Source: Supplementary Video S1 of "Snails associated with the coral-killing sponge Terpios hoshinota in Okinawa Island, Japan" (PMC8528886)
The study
The authors survey Terpios hoshinota, a thin, dark encrusting sponge that overgrows live corals, on shallow reefs around Okinawa. They look for small snails living on it, describe them by microscopy and shell form, and use COI DNA barcoding to identify them.

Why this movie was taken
It records two live snails together, from sponge material collected at Nakijin and observed in September 2020. The snails are very small (the paper gives shell heights under 2.5 mm) and dark, so most were found under a dissecting microscope. This is a single-panel colour view without fluorescent markers or experimental treatment; colours are natural. The snails were watched on the sponge surface and also after transfer to a Petri dish; it is not certain which surface is shown here. The instrument, frame interval, playback speed and scale are not stated, and no clock or scale bar is visible in the frames supplied.

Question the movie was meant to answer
How do the two snails behave towards each other, and how do their positions and contact change over time?

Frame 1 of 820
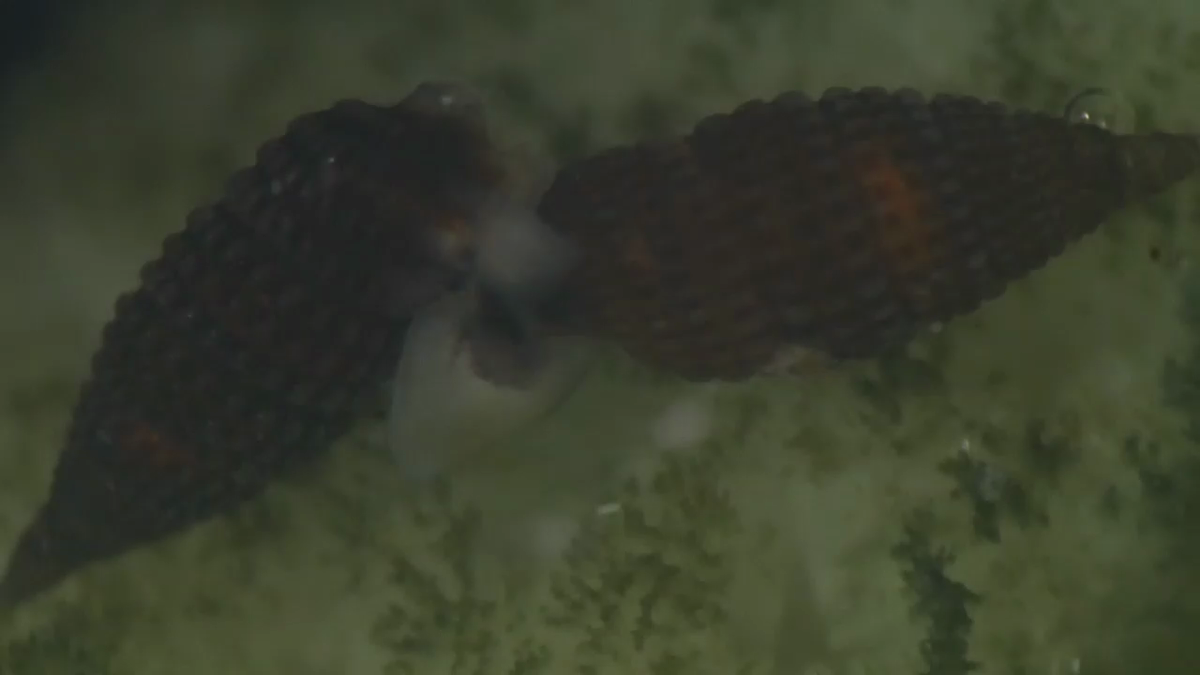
Two tiny marine gastropods, both alive and with soft parts extended, are meeting at their apertural ends. Each carries a tall, tightly coiled shell with spiral rows of beads. This form fits the Cerithiopsidae, a family known from other work to live on sponges and feed on them with a long extensible proboscis, although the frame alone cannot identify the species. The shell protects the viscera, while the head, sensory tentacles and muscular foot emerge from the aperture; small snails like these usually glide on mucus using cilia and foot muscle, and can withdraw by contracting the columellar muscle. Dark shells would probably be inconspicuous on the dark sponge *Terpios*.

The movie asks how the two animals treat each other: whether they hold contact, climb, turn or part. Here their pointed spires face away from each other and pale, translucent tissue fills the gap between the apertures. The broad pale sheet beside the left-hand snail is probably its foot, and the darker lobe over it may be pigmented head tissue or the operculum. Neither snail has sealed itself in, so they appear to tolerate this closeness. Courtship, mating, tactile inspection or a chance encounter all remain possible; a single frame cannot separate them.

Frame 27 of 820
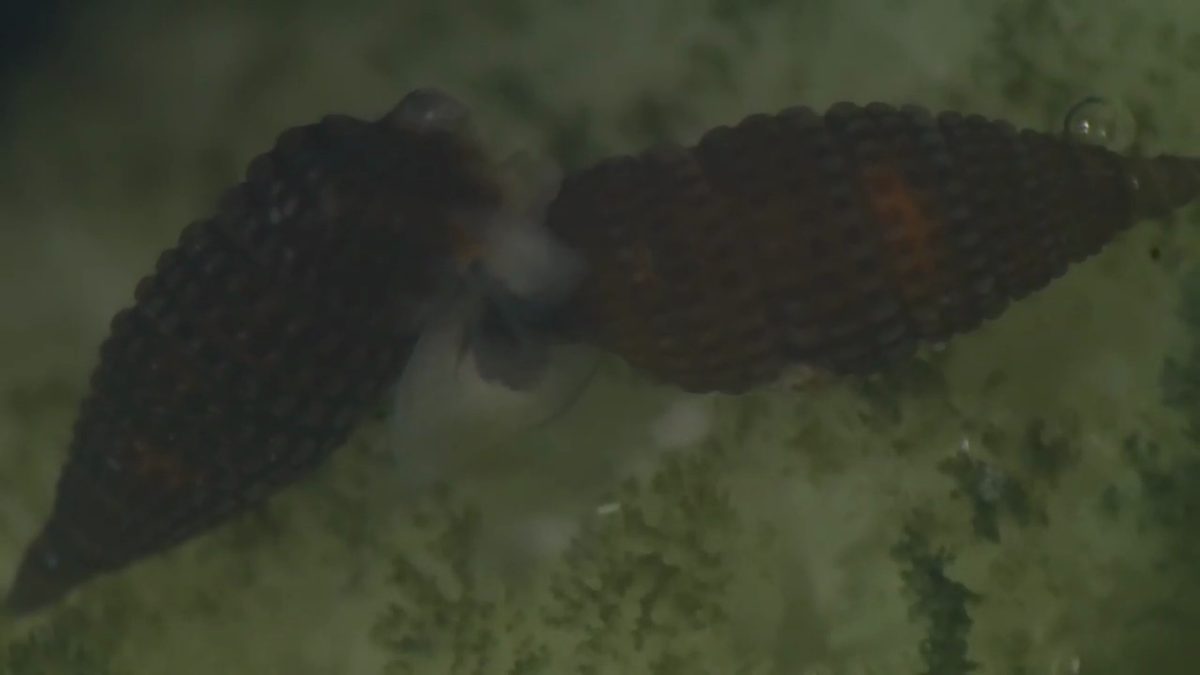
The two snails keep their apertural ends together while both shift their shells, so the encounter is sustained contact rather than a passing touch. The right-hand snail's spire dips by about two-thirds of a bead-row's width, mostly in the second half of the interval, while its apertural end stays nearly still. The left-hand snail's outline moves much less, with its spire edging a little toward its partner, but its beads slide across the shell by about half a bead-row. Its shell is therefore rolling slightly about its long axis. The growths on the substrate stay put, so the animals themselves are moving.

Since each shell is a rigid load carried on soft tissue, small tilts and rolls like these probably come from columellar muscle tension or a change in foot grip. The near-simultaneous movement could mean that one animal is turning or tugging the other through their contact, but independent adjustments would look similar. Pale tissue still spans the gap and the dark lobe stays over the foot-like sheet, so neither snail withdraws. No penetrating or feeding organ can be made out, so mating and inspection both remain possible.

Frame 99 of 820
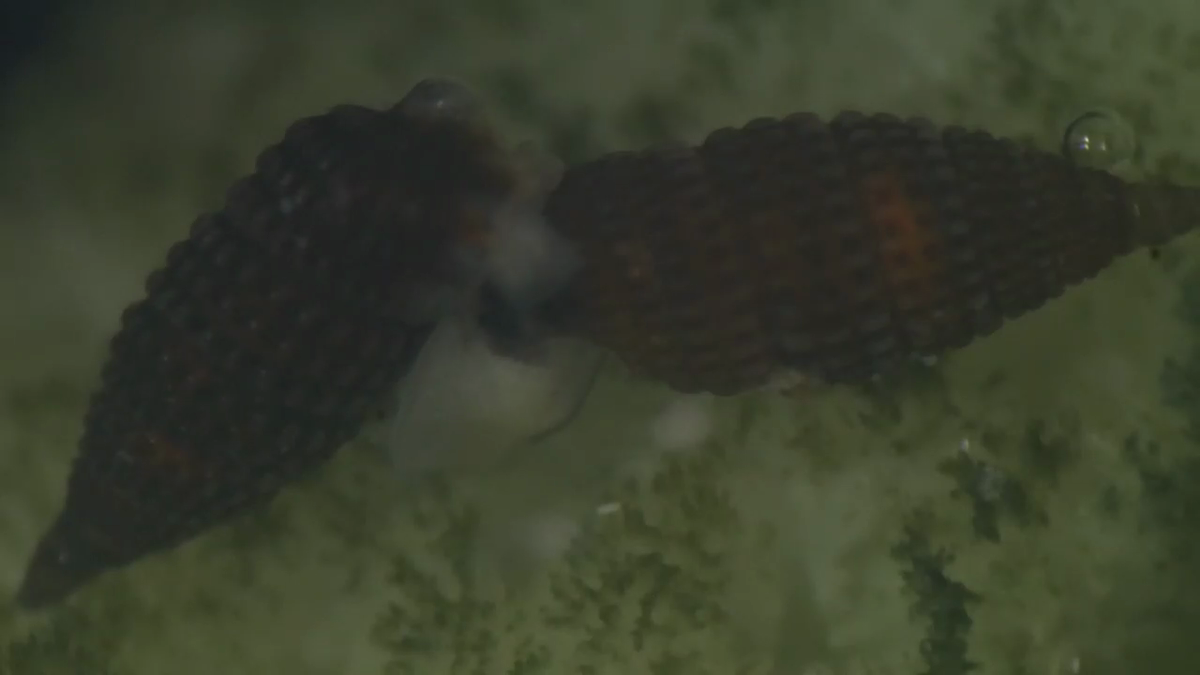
The snails hold their contact and continue to adjust their posture, first one and then the other. The right-hand snail lowers its spire by nearly a bead-row's width around mid-interval and then holds it there, while its apertural end barely moves. This pivoting probably comes from columellar muscle or foot tension acting near the aperture. The left-hand snail moves mainly at the end, when its shell shifts slightly toward its partner. The staggered timing makes simple joint tugging less likely here, though a delayed pull remains possible.

Between them, the dark lobe draws up and partly clears the pale sheet late in the interval, exposing more translucent tissue and a thin, curved rim. Because the lobe moves over the sheet, flexible head or foot tissue seems more likely than a rigid operculum; the rim could belong to an operculum or the foot margin. Neither animal withdraws, and no copulatory or feeding organ can be made out.

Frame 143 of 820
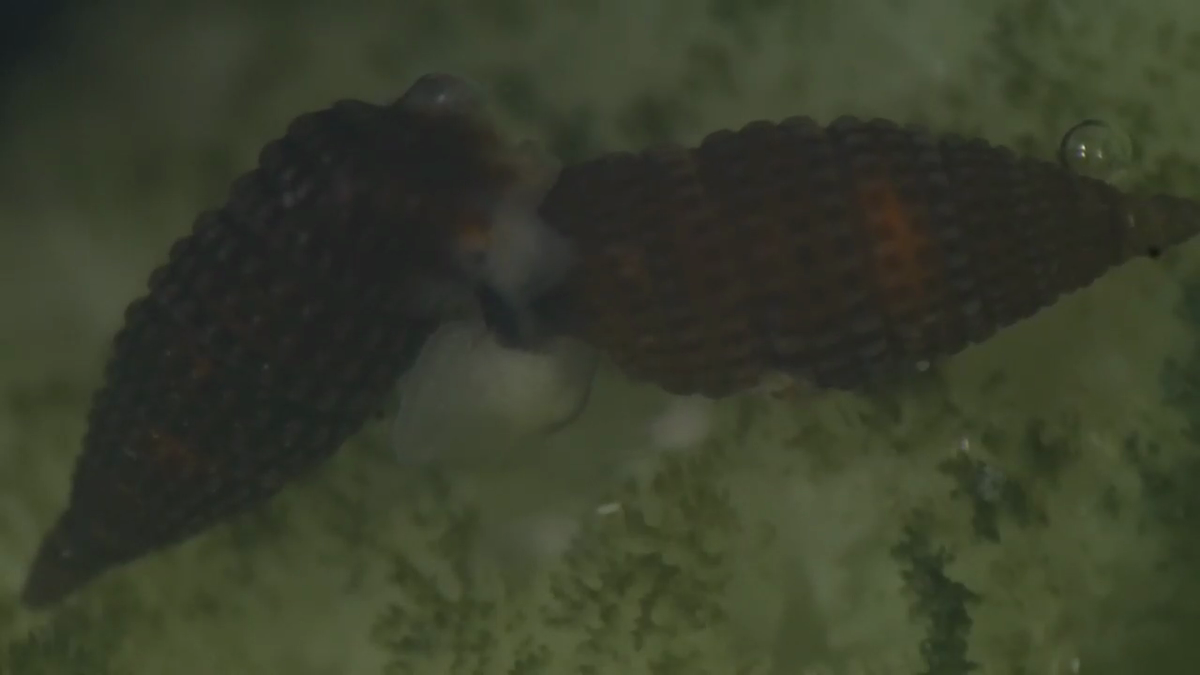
The snails stay joined at their apertures, and the right-hand one rocks its shell rather than leaving. Its spire dips by about half a bead-row's width early in the interval, pauses, then rises part of the way back. The shell also edges slightly toward its partner while the marks on the substrate stay fixed. Partial recovery suggests muscle tension that is applied and then eased, probably by the columellar muscle or foot, more than steady creeping or a slow sag. The left-hand shell shifts only slightly inward, so a gentle mutual pull through the shared contact remains possible.

Between the apertures, the dark lobe narrows and the pale sheet shows a rounder, clearer margin, with its curved rim drawn in slightly. This change of shape fits soft foot or head tissue flexing, although a small tilt could also alter the outline. Neither snail withdraws. Sustained contact with small adjustments is compatible with mating, but no transfer structure is visible, and inspection or simple entanglement would look similar.

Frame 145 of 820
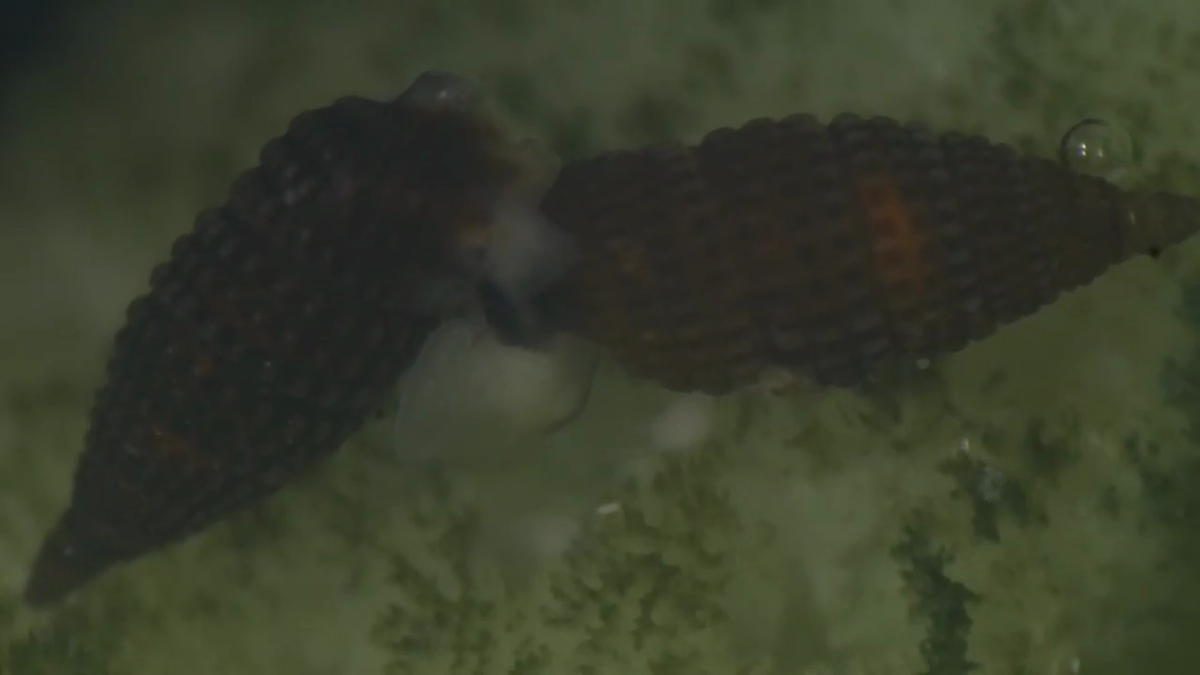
The snails hold their contact and barely change over these two frames. The right-hand snail's shell lifts by roughly a tenth of a bead-row's width, in the same direction as its earlier partial rise, and the left-hand snail's spire tip shifts very slightly toward its partner. The substrate growths and the curved rim of the pale sheet stay where they were, so the shells probably move a little over soft tissue that keeps its position, as they would if columellar or foot tension were still easing. The step is small and comes with an abrupt sharpening of the shell texture, so video compression may have made a gradual drift look like a twitch.

The pale tissue bridging the apertures and the dark lobe keep their shape, and neither animal withdraws. This adds nothing to separate mating from inspection or entanglement.

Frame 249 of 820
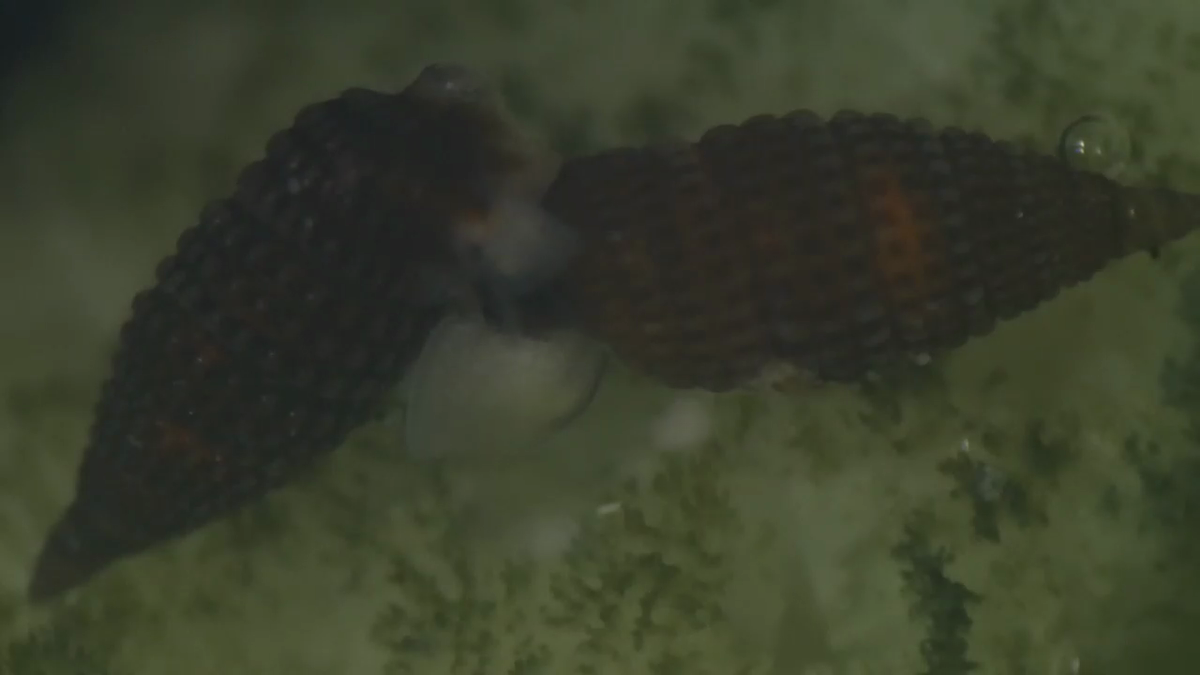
The snails stay joined and now adjust in turn, the right-hand animal first. It raises its shell by roughly a quarter of a bead-row's width early in the interval and then holds it there, completing more of the recovery from its earlier dip. Holding a new position suggests sustained columellar or foot tension more than a passive rebound.

The pale sheet then edges toward the right-hand snail, mostly around mid-interval, and its curved rim settles less than half a bead-row farther over. By the end the left-hand shell has also shifted slightly that way. Sheet and shell moving in the same direction supports the sheet being the left-hand snail's foot, although a pull from its partner would look similar. The dark lobe looks narrower, so soft tissue is probably still flexing between the apertures.

Neither snail withdraws or turns away. Such persistence makes a brief chance touch less likely, but with no transfer organ visible, mating, prolonged inspection and entanglement remain open.

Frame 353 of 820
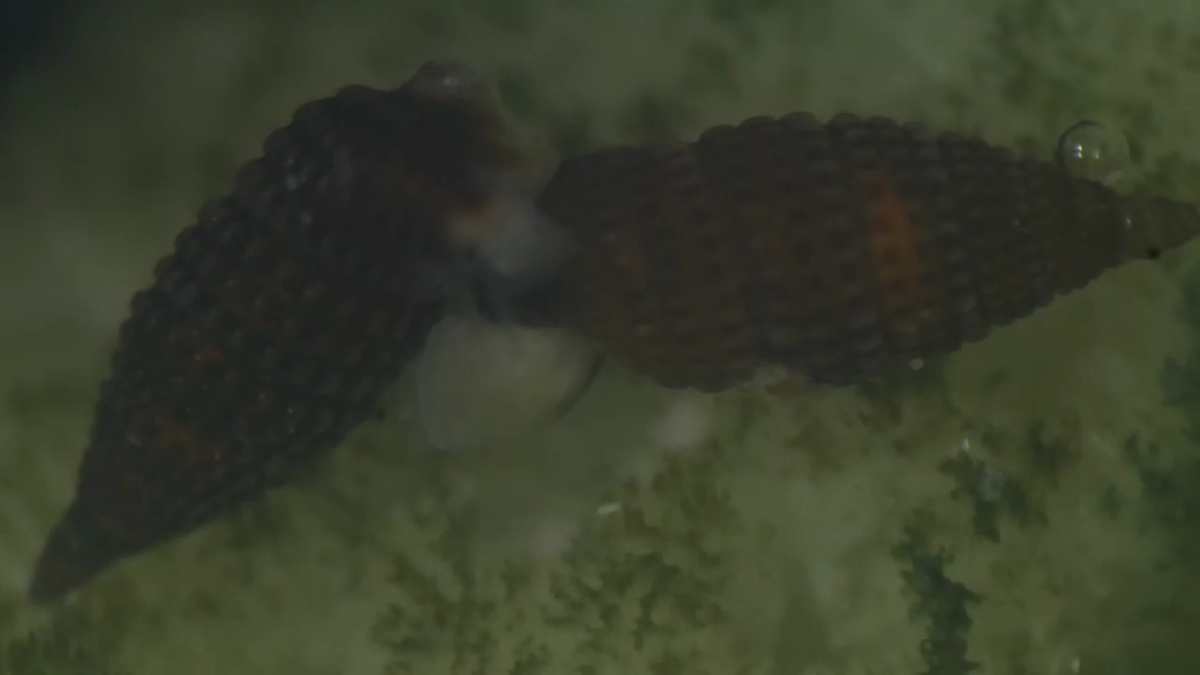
The snails keep their apertures together and change most in the soft tissue between them. The pale sheet's margin next to the left-hand shell draws inward steadily, by a little over half a bead-row's width in all, and the curved rim facing the partner also creeps inward by somewhat less. The sheet therefore narrows from both sides while its free end pulls back slightly. If it is the left-hand snail's foot, its muscle is probably contracting slowly across the whole sole; a tilt of the sheet could look the same.

The right-hand shell makes a small adjustment early on and then holds still. Its spire sinks by about a quarter of a bead-row, giving back much of its earlier rise, and the shell edges slightly toward its partner. Both changes are compatible with gentle columellar or foot tension in either animal, so they do not show who is pulling. Neither snail retreats. The long, quiet hold makes simple chance contact less likely, but no transfer organ is visible, so mating remains unproven.

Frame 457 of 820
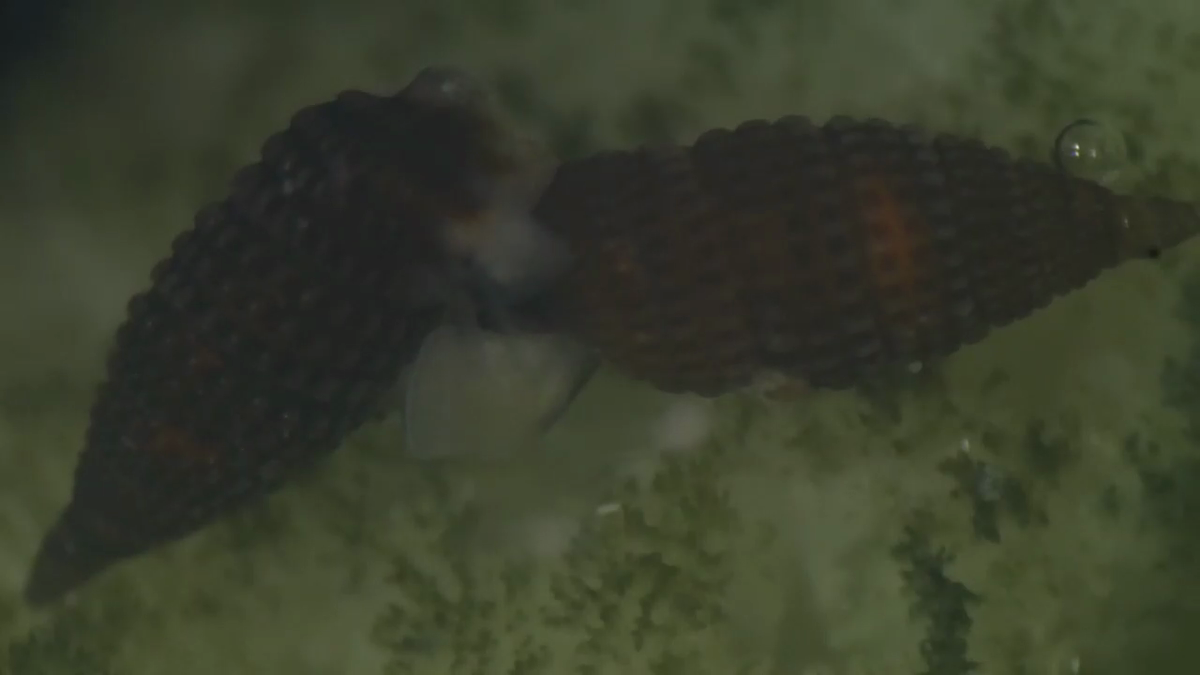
The snails keep their contact while the pale sheet between them changes shape, reversing much of its recent narrowing. Its margin beside the left-hand snail moves steadily back outward through the interval, by about half a bead-row's width, and its rounded free end becomes flatter and squarer. The rim facing the partner straightens. If the sheet is the left-hand snail's foot, its muscles are probably relaxing or spreading the sole, with tension straightening the edges. Broadening and straightening together favour flexible tissue over a rigid operculum, although a change in tilt could contribute.

Late in the interval, both shells shift slightly toward the left-hand snail's side, and their apertural ends settle a little toward the side of the sheet, while the substrate stays fixed. This shared direction is compatible with mechanical coupling through the contact, but doesn't show who pulls. The snails neither part nor withdraw. Active soft tissue in a maintained hold would suit mating or prolonged inspection; no transfer organ is visible, so entanglement also remains possible.

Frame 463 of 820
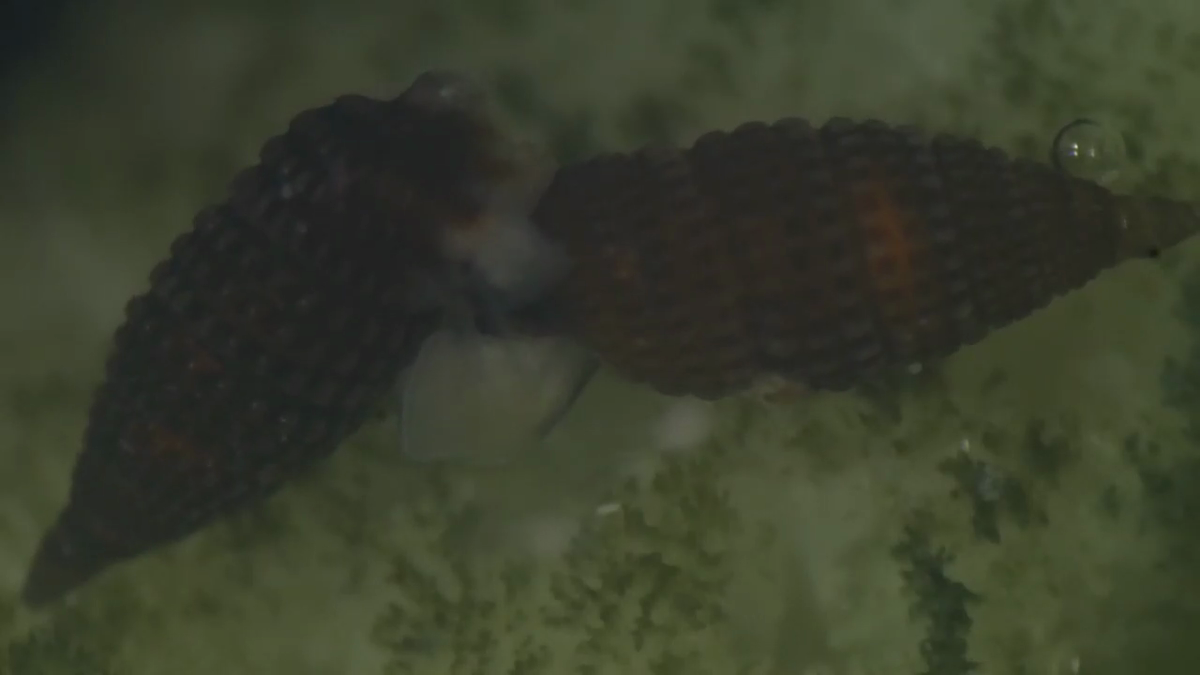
The snails hold their contact while both shells make a small, quick shared shift over these six frames. Their apertural ends move by roughly a sixth of a bead-row's width, mainly toward the side where the pale sheet lies and slightly toward the left-hand animal, while the substrate growths stay put. The pale sheet moves with them, and its margin beside the left-hand shell edges outward a little farther than its partner-facing rim, so the sheet probably keeps spreading slowly, as a relaxing foot would.

Shells and soft tissue moving together still fits two animals mechanically coupled at their apertures, but it does not show which one pulls. The dark lobe and the pale tissue bridging the apertures keep their shape, and neither snail withdraws. Mating, inspection and entanglement therefore remain as open as before.

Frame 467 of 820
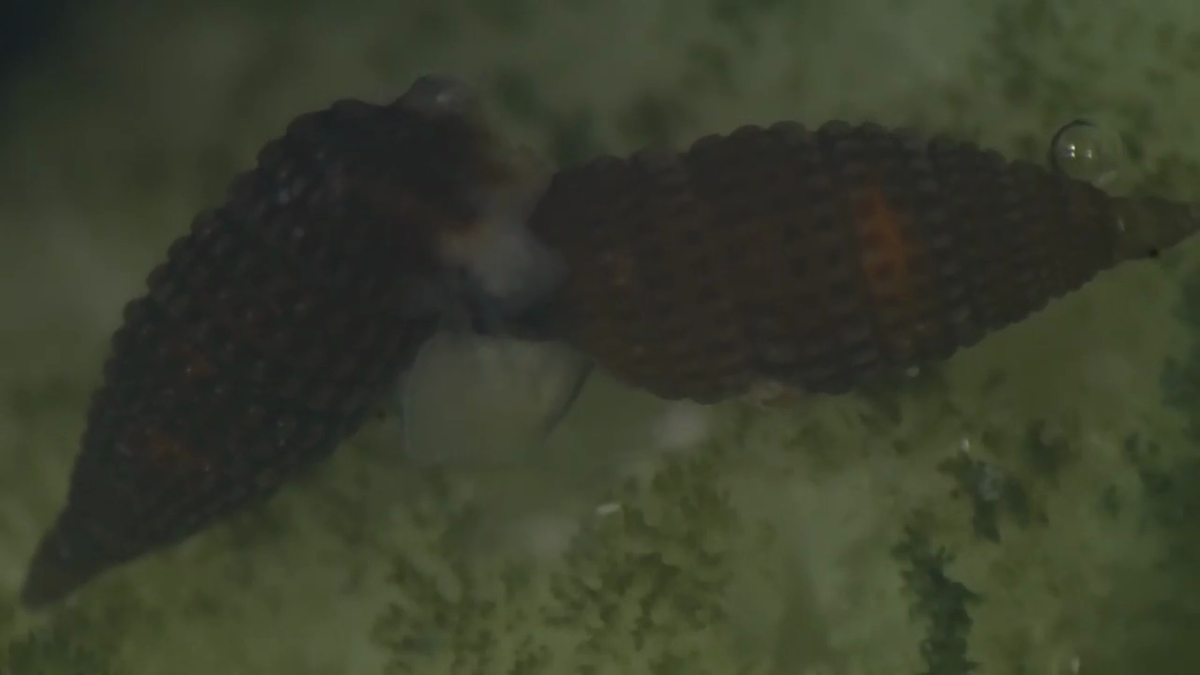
The snails stay joined and continue the same quick shared movement. Over these four frames the right-hand snail's apertural end moves by nearly a quarter of a bead-row's width and the left-hand snail's by about a sixth, both toward the side where the pale sheet lies and a little toward the left-hand animal, while the substrate growths stay fixed. For so few frames this is a brisk shift after a long quiet spell. The sheet's partner-facing rim moves with the shells, but its margin beside the left-hand shell hardly shifts, so the slow spreading suggested over the previous few frames does not clearly continue.

Shared movement again fits two bodies mechanically linked at their apertures. The larger step on the right side makes it possible that this animal moves first, probably by a small change in foot or columellar tension, though it does not prove which one acts. The pale bridging tissue remains extended and neither snail withdraws, leaving mating, inspection and entanglement unresolved.

